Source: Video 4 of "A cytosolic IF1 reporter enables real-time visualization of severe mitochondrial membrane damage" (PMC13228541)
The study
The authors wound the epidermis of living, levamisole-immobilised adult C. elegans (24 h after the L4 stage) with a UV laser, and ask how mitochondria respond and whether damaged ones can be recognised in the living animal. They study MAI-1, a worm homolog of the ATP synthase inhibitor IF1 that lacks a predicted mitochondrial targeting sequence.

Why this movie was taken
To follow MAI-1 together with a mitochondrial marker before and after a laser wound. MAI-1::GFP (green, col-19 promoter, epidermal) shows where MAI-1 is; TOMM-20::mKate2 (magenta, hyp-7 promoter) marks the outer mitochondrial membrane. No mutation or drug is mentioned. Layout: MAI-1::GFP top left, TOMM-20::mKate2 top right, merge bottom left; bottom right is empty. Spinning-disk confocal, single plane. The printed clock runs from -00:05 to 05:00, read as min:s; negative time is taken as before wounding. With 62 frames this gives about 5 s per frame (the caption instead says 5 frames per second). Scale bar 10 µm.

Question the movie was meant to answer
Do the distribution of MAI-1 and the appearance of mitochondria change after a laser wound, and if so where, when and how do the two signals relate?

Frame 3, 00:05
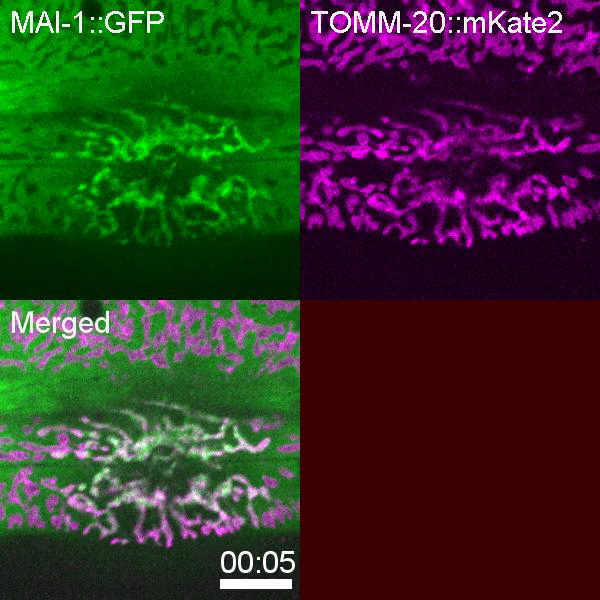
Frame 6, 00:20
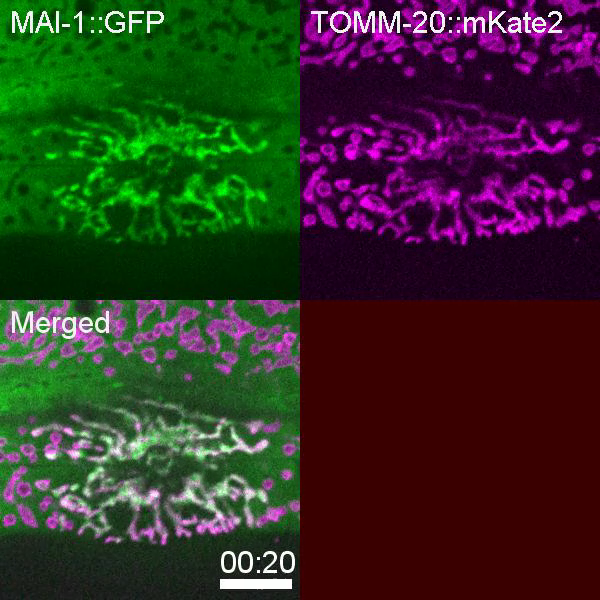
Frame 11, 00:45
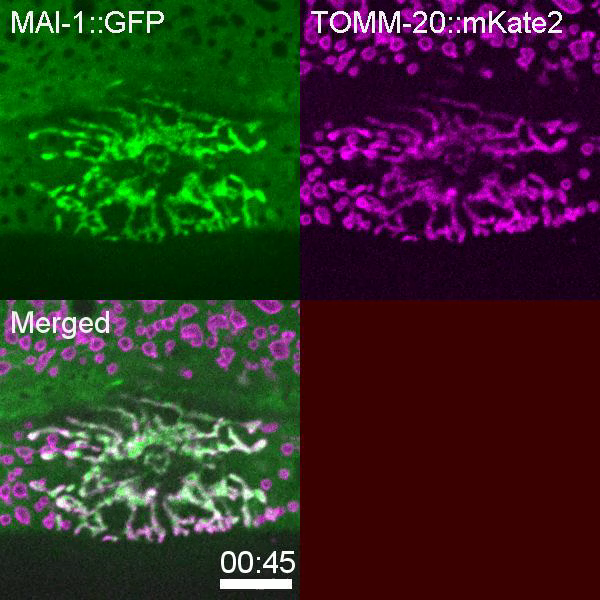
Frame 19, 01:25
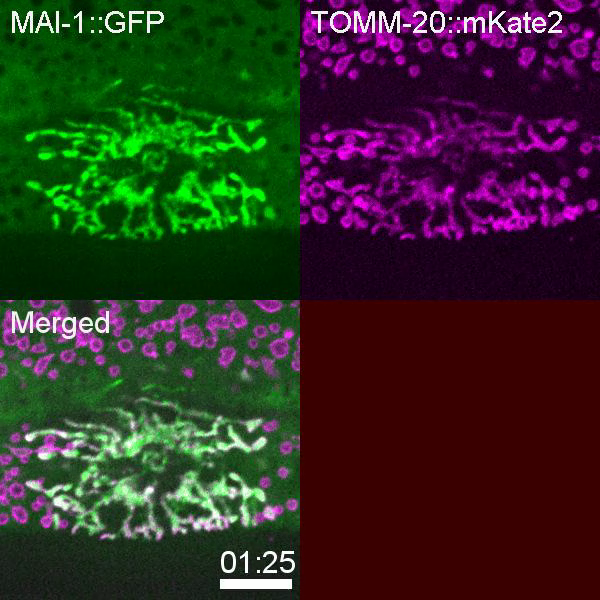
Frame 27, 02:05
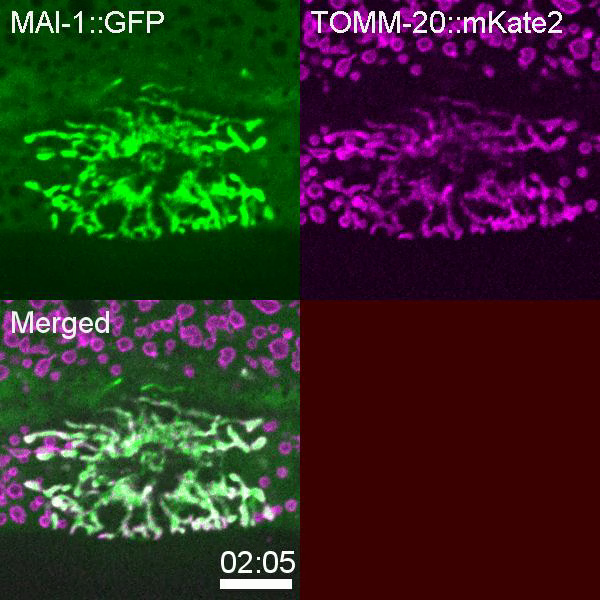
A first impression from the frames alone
Shape change and MAI-1 capture are inversely arranged: captured mitochondria stay branched, while rounded ones exclude MAI-1. Seen: from 00:20 to the end, most MAI-1-positive mitochondria keep tubular branches and ends, while farther ones become TOMM-20-rimmed spheres that remain dark in MAI-1. One might expect fragmentation to be worst nearest the wound. Inference: the nearest organelles may be too leaky or too energy-poor to swell or divide, while distant ones still respond to ions. Shape would then be a poor guide to damage.

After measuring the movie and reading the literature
Marked mitochondria stay branched while unmarked neighbours round up
In one laser-wounded worm, mitochondria that took in the damage marker mostly kept their branched form (2 of 16 measured objects were round at 1 min 25 s) while unmarked ones mostly became spheres (14 of 17), so here roundness is a poor sign of severe damage.

What was not shown comes first. The claim that rupture itself prevents rounding needs matrix content, MAI-1 and outer-membrane shape in the same organelles, plus osmotic, Ca2+ or MIRO-1 manipulation and z-stacks. None can be run here. The nearest test, shape by matrix content in Video 2, did not separate the classes by object count and at 5 s ran the other way (matrix-empty 12 of 19 round, matrix-filled 2 of 10).

The arrangement itself is clear in this movie. MAI-1 enters a branched network in the first post-wound frame, while mitochondria outside and across the seam become TOMM-20-rimmed spheres that stay dark in MAI-1. At 01:25, 2 of 16 positive and 14 of 17 negative objects are round; at 05:00, 3 of 19 and 13 of 16. The difference survives matching by area (3 of 11 versus 11 of 12) and by distance (2 of 9 versus 5 of 5). Each zone compared with its own pre-wound state agrees: skeleton length per area is unchanged in the captured zone but falls outside it. It is not a perfect freeze: the captured network later thickens, and patch persistence is no better there by five minutes.

Video 5, with cMAI-2, repeats it (captured 3 of 10 round, outside 16 of 25). Videos 6 and 7 show by eye that unmarked organelles lose potential, round while depolarised and then repolarise. Lost potential therefore does not block rounding, which makes the reader's 'too energy-poor' less likely than 'too leaky'. Fig. S2D, in one animal, shows branched MAI-1 structures lacking matrix marker beside matrix-filled spheres.

My reading, inferred, is that rounding belongs to mitochondria that are still sealed, and those ruptured first keep their shape. Laser fixation and local loss of the Ca2+/MIRO-1 signal remain open. It is not a general inverse rule: captured mitochondria are round after ultrasound and miniSOG, and in Video 7.

The source figures display the pattern (2E-F, 3C, S2D, S3B), but in the passages read the text does not relate shape to capture and captions speak of fragmentation of MAI-1-marked mitochondria. The nearest paper opened, from the same laboratory, reports the outer rounding and calls the local network destroyed. What is left as new is that this local network persists as branched, MAI-1-binding outer membrane that mostly does not round within five minutes.

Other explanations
A. Energy or ATP collapse prevents rounding near the wound (12 percent). For: captured zone permanently TMRE-negative. Against: V6 and V7 organelles round while TMRE-negative. ATP unmeasured.
B. Laser fixation, heat or altered cytoplasm holds shapes near the wound (18 percent). For: capture is centred on the wound. Against: the network later thickens; in cold stress, without a laser, matrix-empty mitochondria are networked by eye (Fig. S3B). Not excluded.
C. Local loss of the Ca2+/MIRO-1 shape signal (10 percent). For: rounding after wounding needs GTL-2 and MIRO-1, not MCU-1 or DRP-1. Against: wound Ca2+ should be highest locally (inference). Untested here.
D. Crowded fragments read as a network (5 percent). For: Fig. 1D shows discontinuous TOMM-20 at 30 min. Against: area-matched counts still differ (3 of 11 versus 11 of 12) and skeleton density equals the zone's own pre-wound value. No z-stack.
E. Distance alone: at 9-17 µm the classes still differ (2 of 9 versus 5 of 5), so not sufficient, though negatives are few and many lie across the seam.

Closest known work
PMC7044169 (Fu et al. 2020, same laboratory; opened in passages) is nearest: laser destroyed the local network within seconds while surrounding mitochondria became rounded up to 50-70 µm away, dependent on MIRO-1 and Ca2+, not DRP-1. Same: outer rounding. Left as new: what matrix markers show as a destroyed network is here a branched outer membrane that takes up MAI-1 and mostly does not round in 5 min.
PMC5762872 (Sci Rep 2018; opened in passages): CCCP-depolarised mammalian mitochondria shorten to spheroids without fission with membranes intact. Differs: no ruptured, non-rounding population.
PMC13228541 (source; opened in passages with figures): capture equals irreversible depolarisation; the arrangement is visible in figures but unanalysed.
PMC9712903 (review) seen in search only.

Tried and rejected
Matrix status per object in V2 left: did not separate the classes and went the other way at frame 3. ATP-3 shape by TMRE in V2 middle: round and tubular profiles both occur in the TMRE-lost zone (circularity 0.03 to 0.18 lost, 0.22 to 0.38 kept), weak. Patch persistence to frame 62, and from frame 1, does not support shape freezing. Phase-correlation drift was unreliable. The front radius in a check is contaminated by bright cytosol. Capture time versus shape is confounded. Searches in checks found nothing closer; they match titles and abstracts only.

